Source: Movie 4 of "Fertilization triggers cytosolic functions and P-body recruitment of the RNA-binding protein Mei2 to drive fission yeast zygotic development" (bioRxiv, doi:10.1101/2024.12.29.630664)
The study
The authors use live imaging and genetics to ask where in the cell Mei2 and its regulators are during sexual reproduction of Schizosaccharomyces pombe, and what Mei2 does in each compartment. Nitrogen-starved haploid P- and M-gametes pair and fuse to form zygotes.

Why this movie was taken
To examine two of Mei2's RNA recognition motifs, using point mutants F239A (in RRM1) and F644A (in RRM3). Four rows: A, Mei2-F239A-sfGFP; B, Mei2-F644A-sfGFP; C and D, the same mutants with two added nuclear localization signals (NLS) flanking sfGFP. Columns, left to right: brightfield; NLS-mTagBFP2 (blue, nuclei); mutant Mei2 (green); mCherry made from an M-gamete-specific promoter (magenta), which enters the partner when cells fuse and so marks fertilization. Epifluorescence, on nitrogen-free medium pads at about 25 °C. The printed clock runs from 00:00 to 16:10 h:min, about 10 min per frame. The legend gives 2 µm scale bars.

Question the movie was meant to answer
Where in the cell is each Mei2 variant before and after gametes fuse, and does its distribution change over time?

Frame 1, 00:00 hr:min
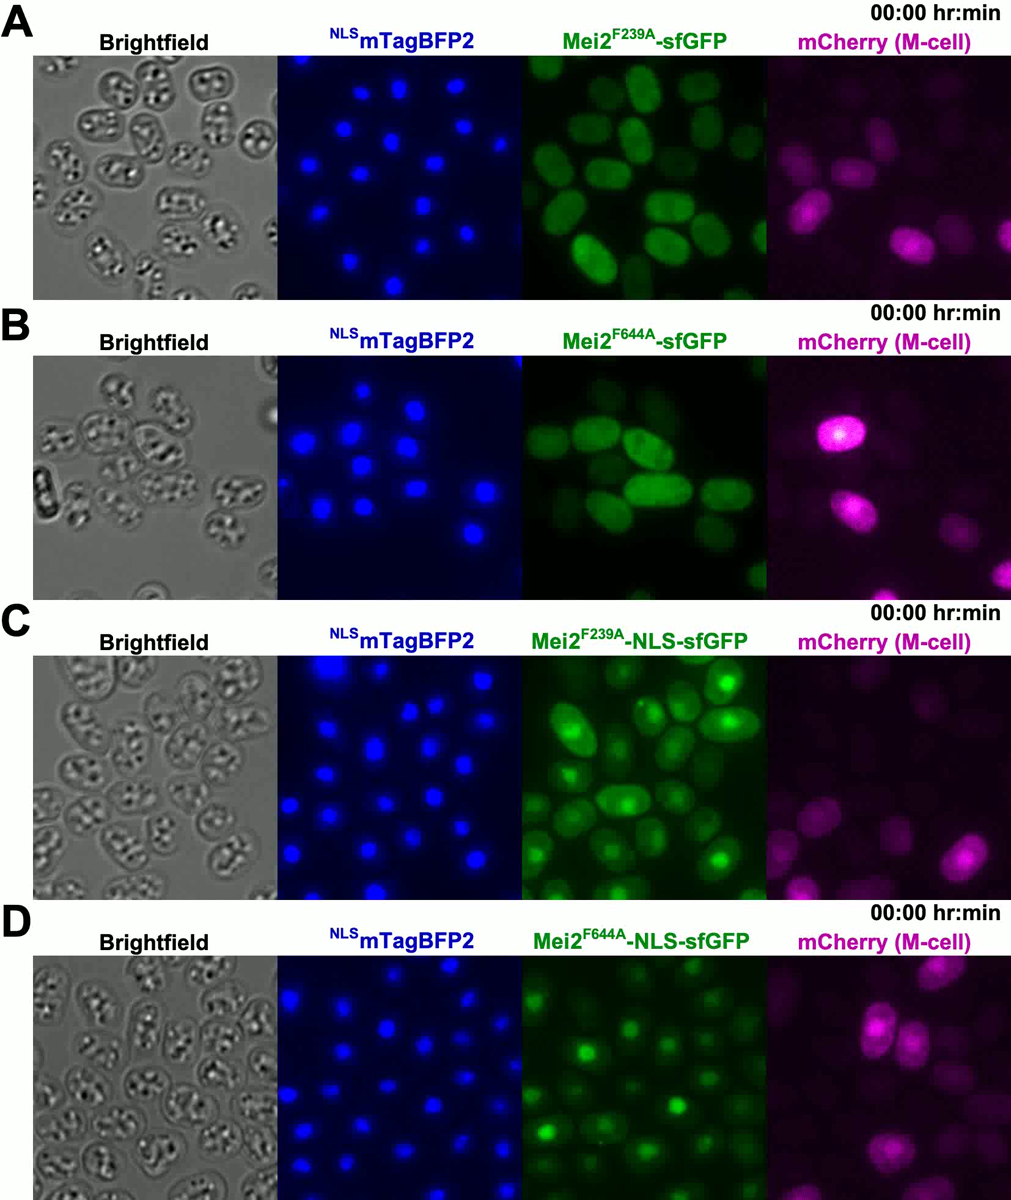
These are starved fission yeast haploids, most of them still separate gametes that have switched on the sexual program. In this yeast, nitrogen loss activates the transcription factor Ste11, which drives pheromone genes and mei2. In haploids the kinase Pat1 holds Mei2 in check. After P- and M-cells fuse, their combined factors induce Mei3, which inhibits Pat1 and frees Mei2 to start meiosis. Wild-type Mei2 then forms a nuclear dot with meiRNA at its gene locus, trapping Mmi1, which otherwise destroys meiotic transcripts. F644A is known to impair RNA binding by RRM3; the role of RRM1 is less clear. The movie asks whether either mutant changes compartment at fertilization, and what forcing it into the nucleus does.

For now, cells are short and rounded, mostly with one nucleus each, and mCherry fills only individual cells, at widely varying levels, with no clear sign of sharing between partners. Neither mutant without an NLS is concentrated in nuclei. F239A is, if anything, slightly weaker over the nucleus than around it (about 0.95-fold) while F644A is slightly stronger (about 1.15-fold), a first hint that the two mutants differ in how much reaches the nucleus. The NLS pulls Mei2 to the nucleus, but F239A keeps a substantial cytoplasmic pool while F644A is mostly nuclear. Uneven Mei2 levels among neighbours probably reflect differing progress into starvation.

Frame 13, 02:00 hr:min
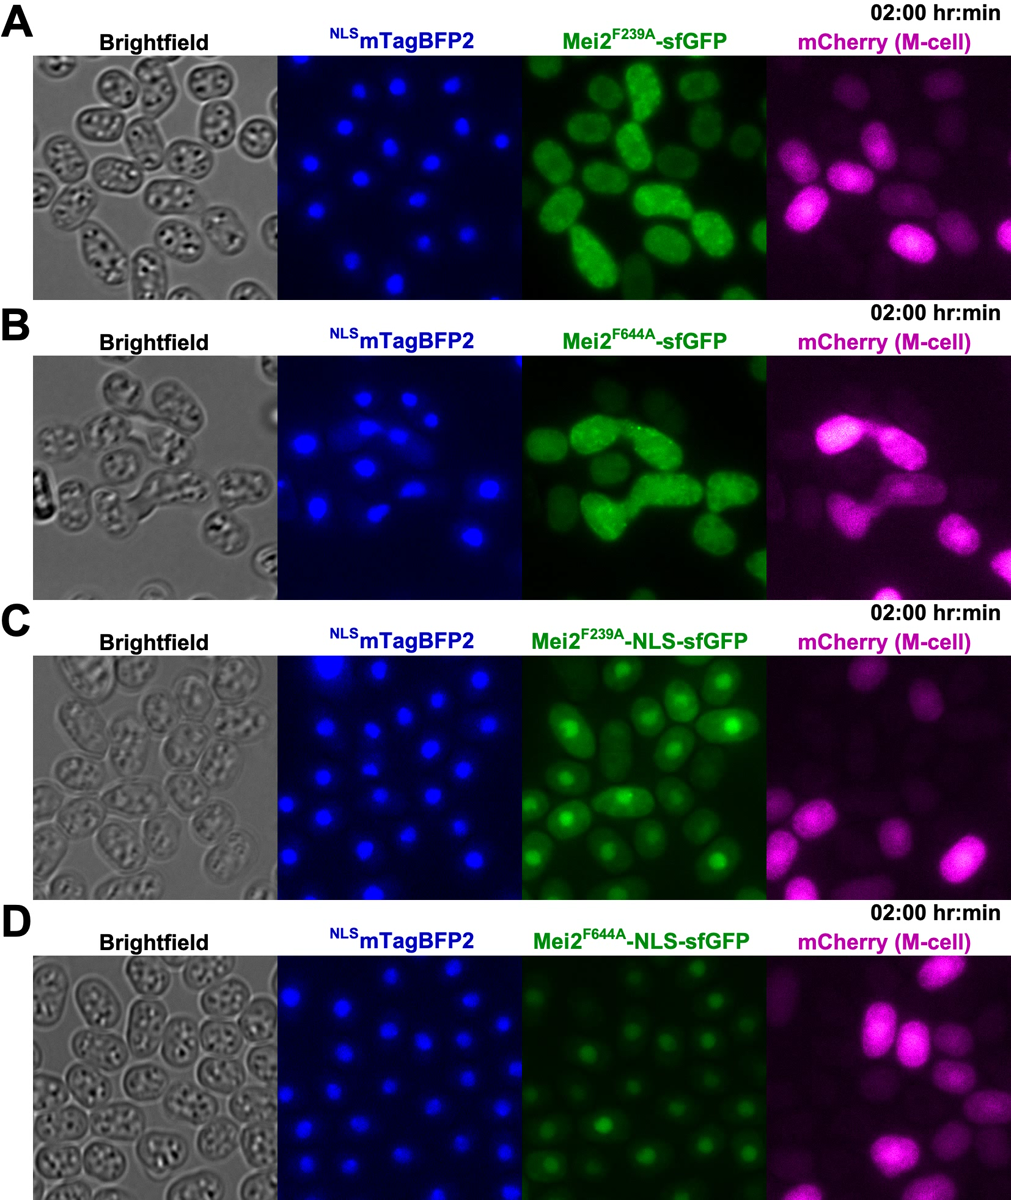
Fertilization has begun in both strains whose Mei2 lacks an NLS. Two F644A pairs fused between about 01:00 and 01:20: mCherry poured into dark partners while falling in the donors, and a cytoplasmic neck now joins each pair. Karyogamy seems to be under way, since the nuclei of one zygote are drawn out toward its neck; in other work, microtubules from the spindle pole bodies pull them together. The other zygote has mTagBFP2 haze in its cytoplasm, perhaps from leakage or slowed import. One F239A pair fused later, judging by mCherry weakly entering a partner by 01:40.

Fusion has not concentrated either mutant in the nucleus, and no clear nuclear dot is visible. F239A is in fact depleted there: its signal over gamete nuclei is about 0.8 of the nearby cytoplasm, although mCherry in the same cells is equal or stronger over nuclei, so cell thickness cannot explain the deficit. F644A shows no such deficit. Loss of RRM1 function therefore seems to lower nuclear Mei2, by weaker import, retention or faster export. Both mutants have become granular, with small puncta in the cytoplasm. Some unfused cells look granular too, so this is not strictly a zygotic response; Mei2 may be joining RNA-protein granules, though vacuoles could add to the texture.

The NLS variants keep their nuclear bias, with mCherry rising but no clear fusion.

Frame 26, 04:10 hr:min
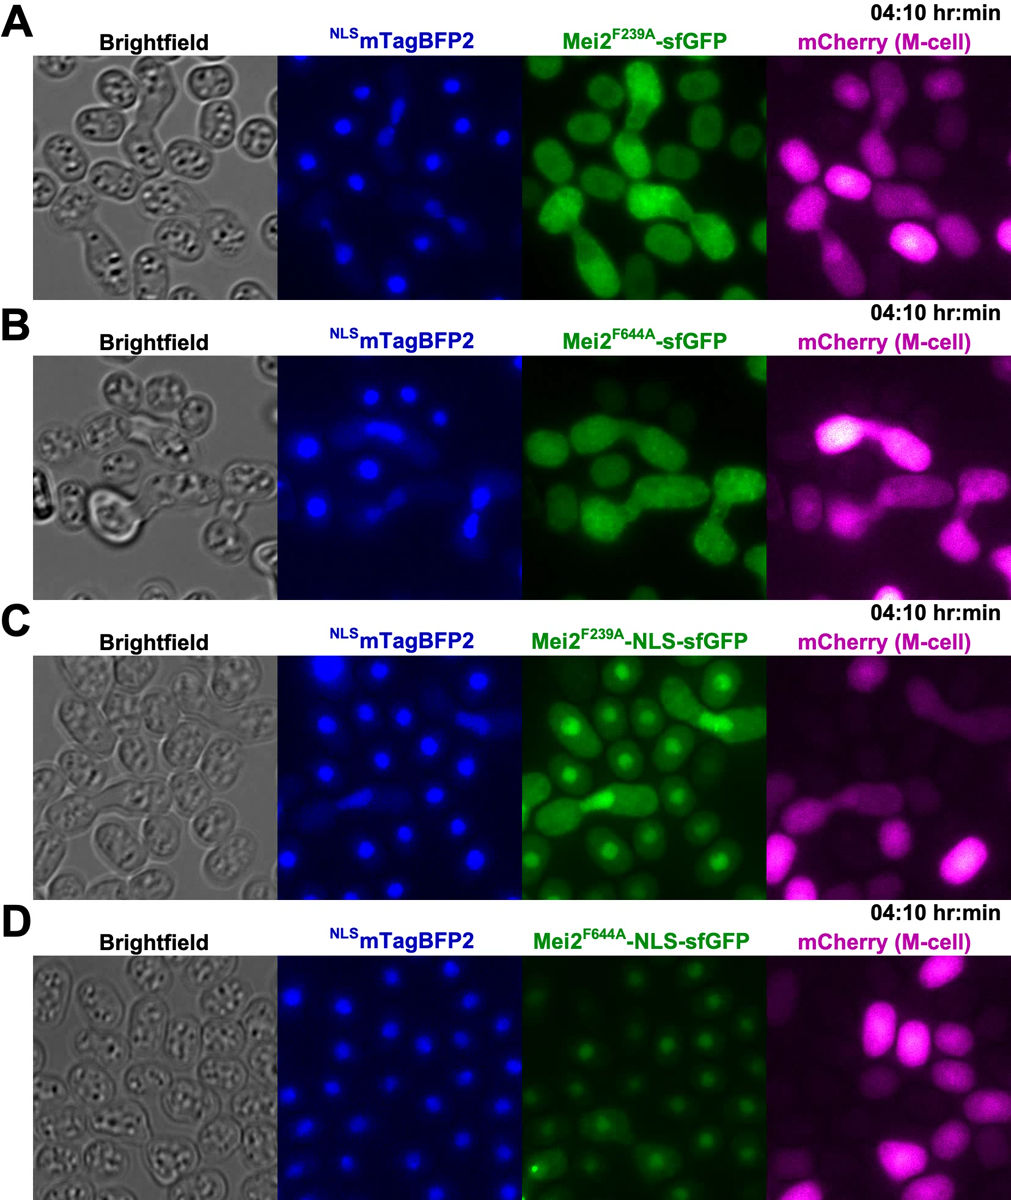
Mating has spread to both NLS strains, and karyogamy is advancing without drawing either unmodified mutant into the nucleus. Two more F239A pairs and a third F644A pair fused around 02:30–02:40, their M-cells sharing mCherry through new necks. Nuclei now lie close together at these necks, while the first F644A zygote has one elongated nuclear mass, suggesting its nuclei have joined. F239A leaves a dim shadow where zygotic nuclei lie, although mCherry is not dim there, so its nuclear depletion persists after fertilization. F644A fills nucleus and cytoplasm more evenly. Puncta come and go, so they look transient rather than progressively assembled by fertilization.

Two F239A-NLS pairs fused around 03:00. Mei2 stays concentrated over their converging nuclei but also fills the cytoplasm. Cytoplasmic mTagBFP2 haze now recurs across the zygotes, suggesting a fusion-linked leak or weakened import, which could also release some NLS-tagged Mei2.

In F644A-NLS, one cell reaches toward an M-cell without receiving mCherry. A cell at the edge of the view carried a bright Mei2 spot over or beside its nucleus from about 03:10 to 04:00. By 04:10 its nucleus has shifted to one end and its cytoplasm holds more Mei2 and mTagBFP2, so it has probably fused with a partner out of view. With RRM3 impaired, the spot may be an aggregate rather than a meiRNA dot.

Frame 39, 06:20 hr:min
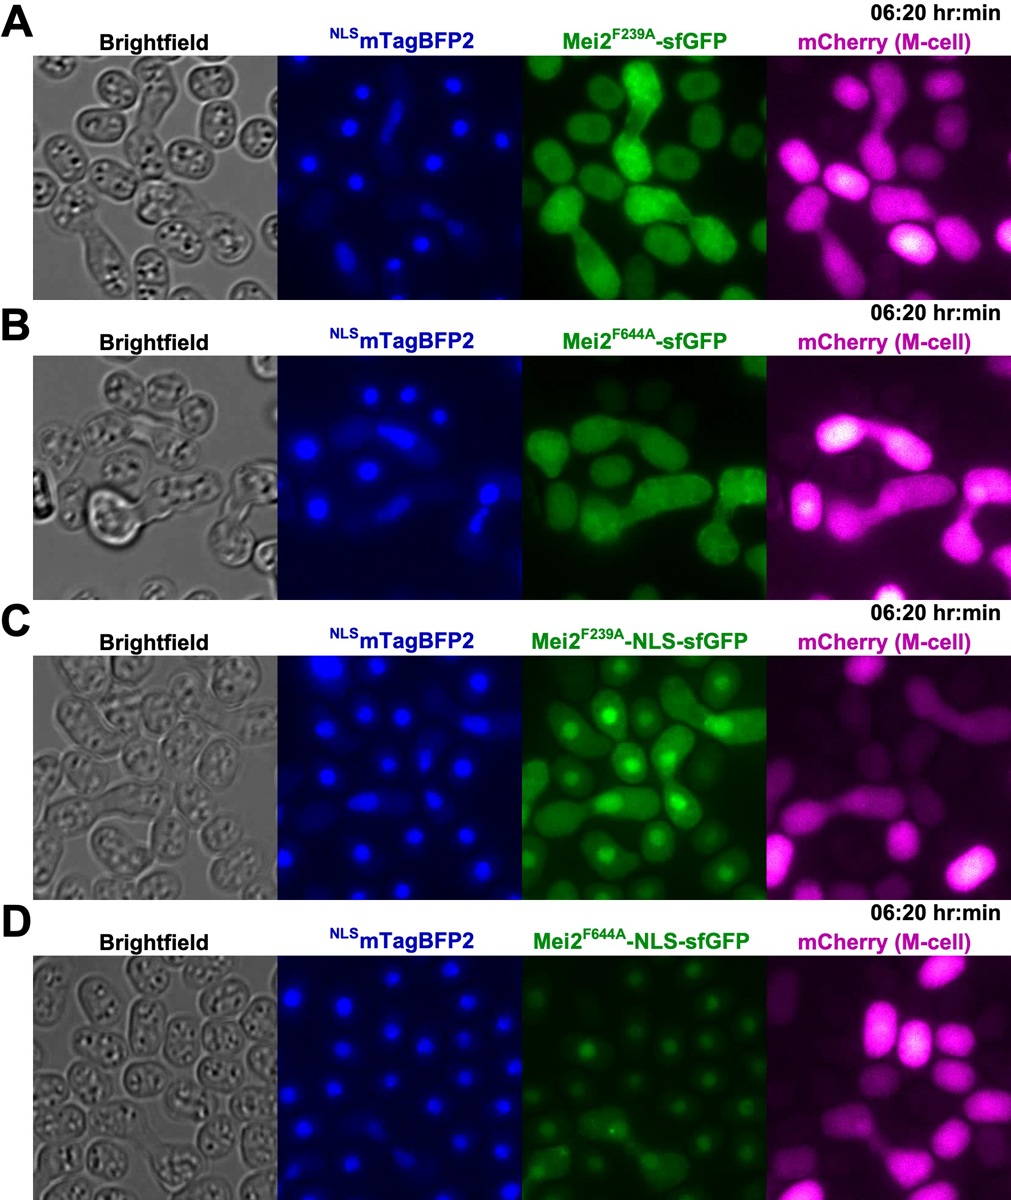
F644A-NLS fertilization is now explicit: an M-cell fused with the partner that had been reaching toward it around 04:30–04:40, sharing mCherry through a narrow neck. The zygote's two nuclei are drawn toward each other. Their Mei2 signal has changed little, but cytoplasmic Mei2 has risen, so nuclear bias has fallen from roughly twofold to about 1.4-fold, while most unfused neighbours stay near twofold. Part of the rise preceded mCherry entry, so courtship may contribute. mTagBFP2 is similarly hazy, so weakened import or leakage could contribute as well as any export of Mei2. Small Mei2 spots appeared in this zygote. The probable zygote at the edge held a separate spot far from its nucleus from 04:40 to 05:20, gone by 05:30, which argues against a stable aggregate.

In F239A-NLS, older zygotes have more compact, merged-looking nuclei that remain Mei2-enriched. A third pair began sharing faint mCherry around 06:10, and its nuclei point toward the junction.

Without an NLS, nuclear signals in several zygotes have coalesced through karyogamy; in one F239A zygote the last thread from the partner half had joined a single nucleus by 05:30. That nucleus still excludes much of F239A, while F644A remains diffuse. F644A puncta were sharpest around 04:30–06:00 and are now faint, as expected of transient granules, though focus may contribute.

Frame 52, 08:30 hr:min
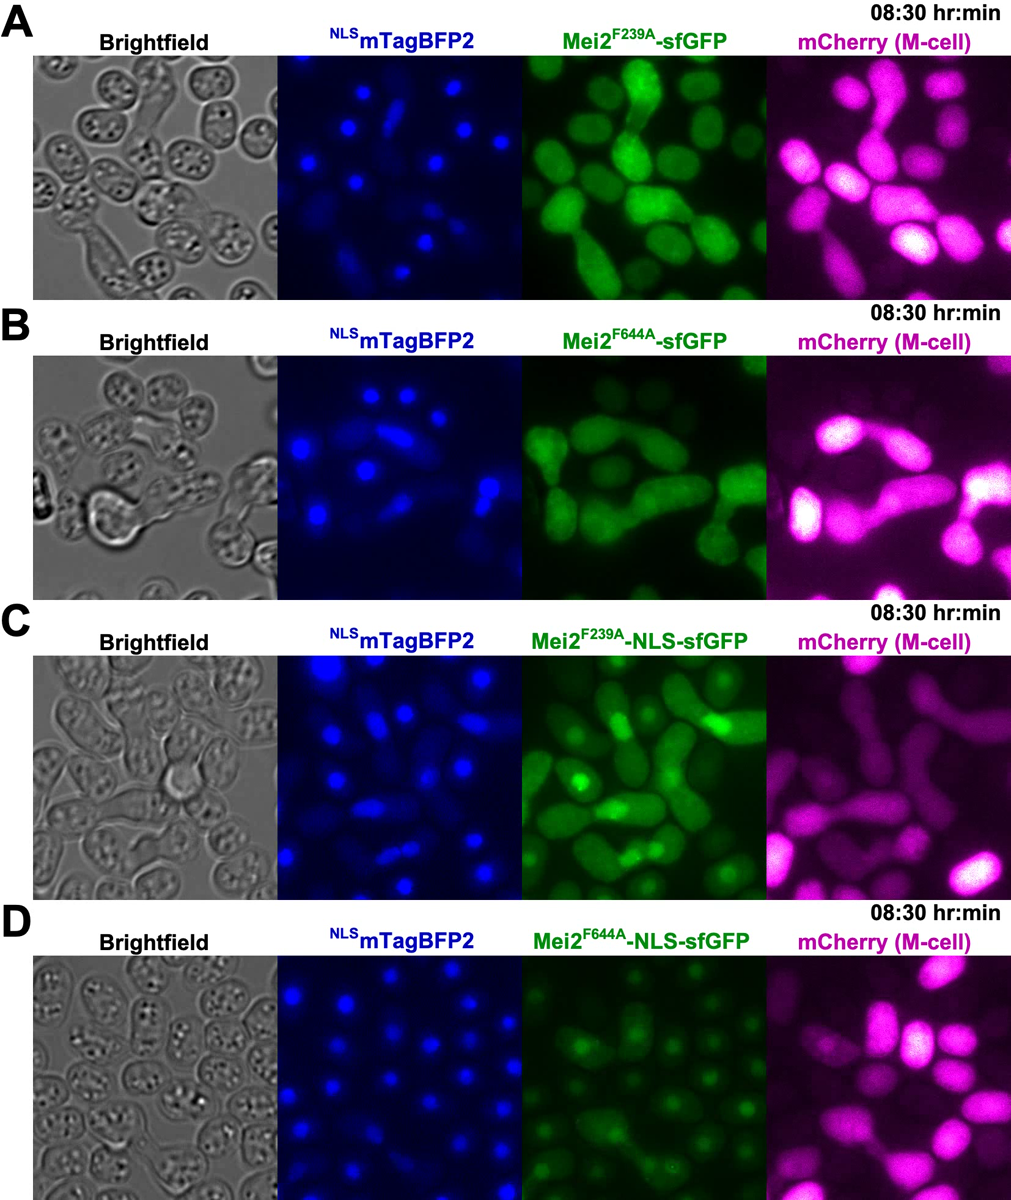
F239A-NLS cells now fertilize in a wave, bringing Mei2-laden nuclei together. Both halves of the third pair share mCherry. A fourth pair fused by about 06:40: its nuclei approached by 07:00 and had merged or abutted by 07:20, as expected of karyogamy. In a fifth, the M-cell lost mCherry to its partner from about 07:20, and the nuclei now nearly touch. Mei2 stays strongest over these nuclei while filling the cytoplasm; the third zygote looks more diffuse, perhaps because its nucleus is out of focus.

In F644A-NLS, mCherry faintly entering a dark cell beside an M-cell by 08:30 suggests a second fusion. The two nuclei of its older zygote remain only weakly Mei2-enriched.

Without an NLS, neither mutant enters nuclei in bulk. F644A puncta recurred around 06:40–07:20, then weakened, supporting transience. One F644A cell has extended toward an M-cell without receiving mCherry. The oldest zygotes, some seven hours after fusion, show no nuclear division. In the F239A zygote that completed karyogamy, however, the single nucleus has started to blur since about 08:20, its mTagBFP2 spreading into the cytoplasm and the Mei2-poor shadow fading, while unfused neighbours stay sharp. The nuclear barrier may be loosening, or the nucleus may be preparing to divide.

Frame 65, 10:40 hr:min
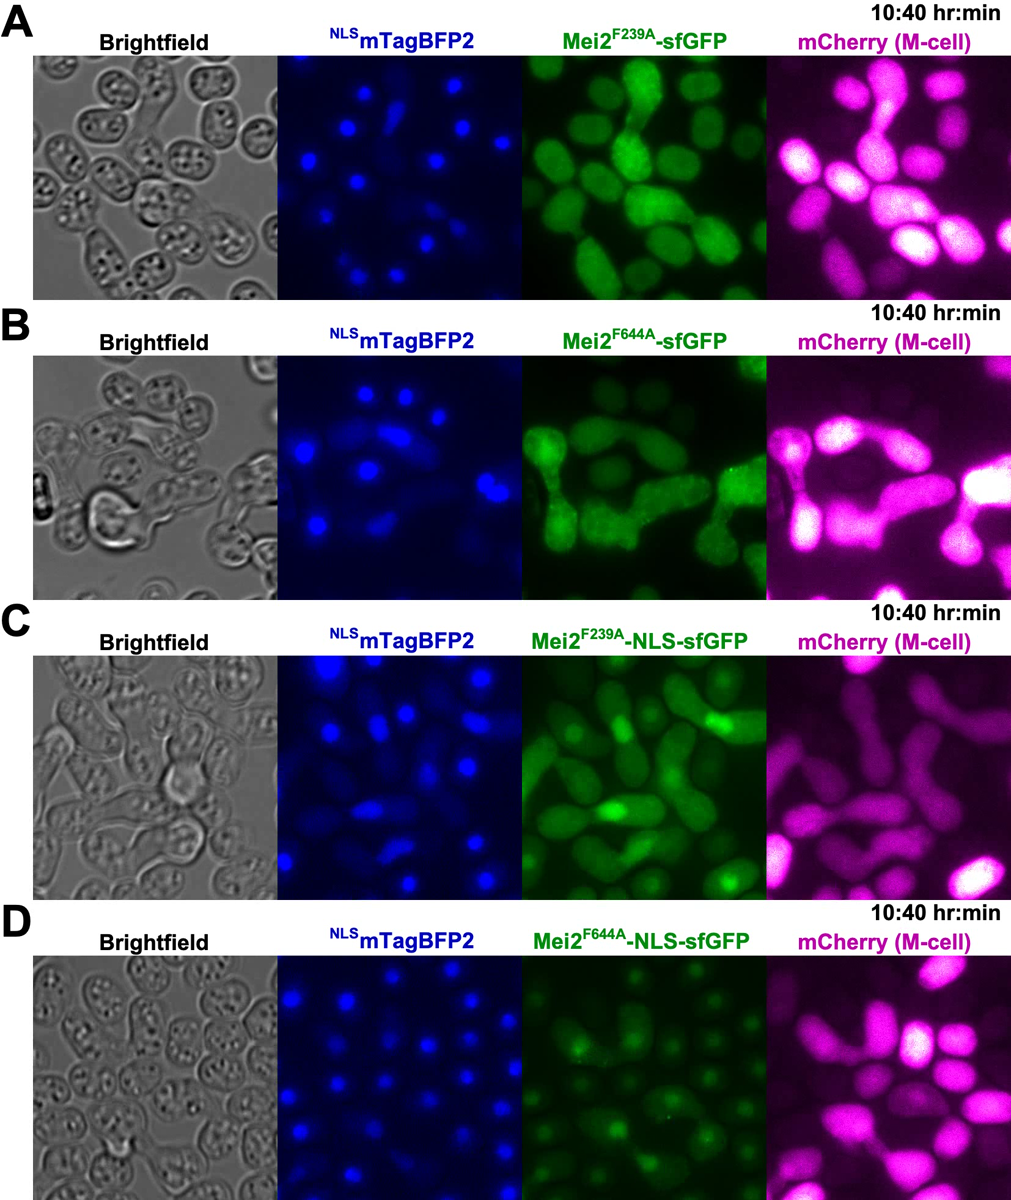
One F239A zygote divides its nucleus instead of entering recognizable meiosis. The nucleus made by karyogamy stayed blurred until 09:00, then by 09:10 was two separate masses. One passed through the neck into the other half by 09:20–09:30, leaving a small trailing fragment behind. A wall-like boundary appears at the neck from about 09:30, and by 10:40 each half has its own nucleus and the mCherry bridge has almost gone. Nuclear division followed by septation points to mitosis and cytokinesis, although no spindle is labelled. In other work, about a third of zygotes lacking Mei2 divide mitotically, driven by Mei3 [PMC7815208].

An F644A cell that had extended toward an M-cell fused with it around 10:00: mCherry filled it by 10:40 as the donor dimmed. F644A puncta sharpened again from about 09:10, including in older zygotes, supporting recurrent RNA-protein granules, though focus varies.

In F239A-NLS, the fifth zygote's nuclei have merged or abutted. A neighbouring gamete that shares mCherry sent its Mei2-rich nucleus toward the junction by 09:10, then that nucleus left view, probably by migrating into the partner.

The second F644A-NLS fusion is confirmed by strong mCherry sharing, and faint mCherry in another cell suggests a third. A bright Mei2 spot came and went near a nucleus in the second. The first zygote regains nuclear Mei2 in two separate masses, so retention recovers before karyogamy is complete.

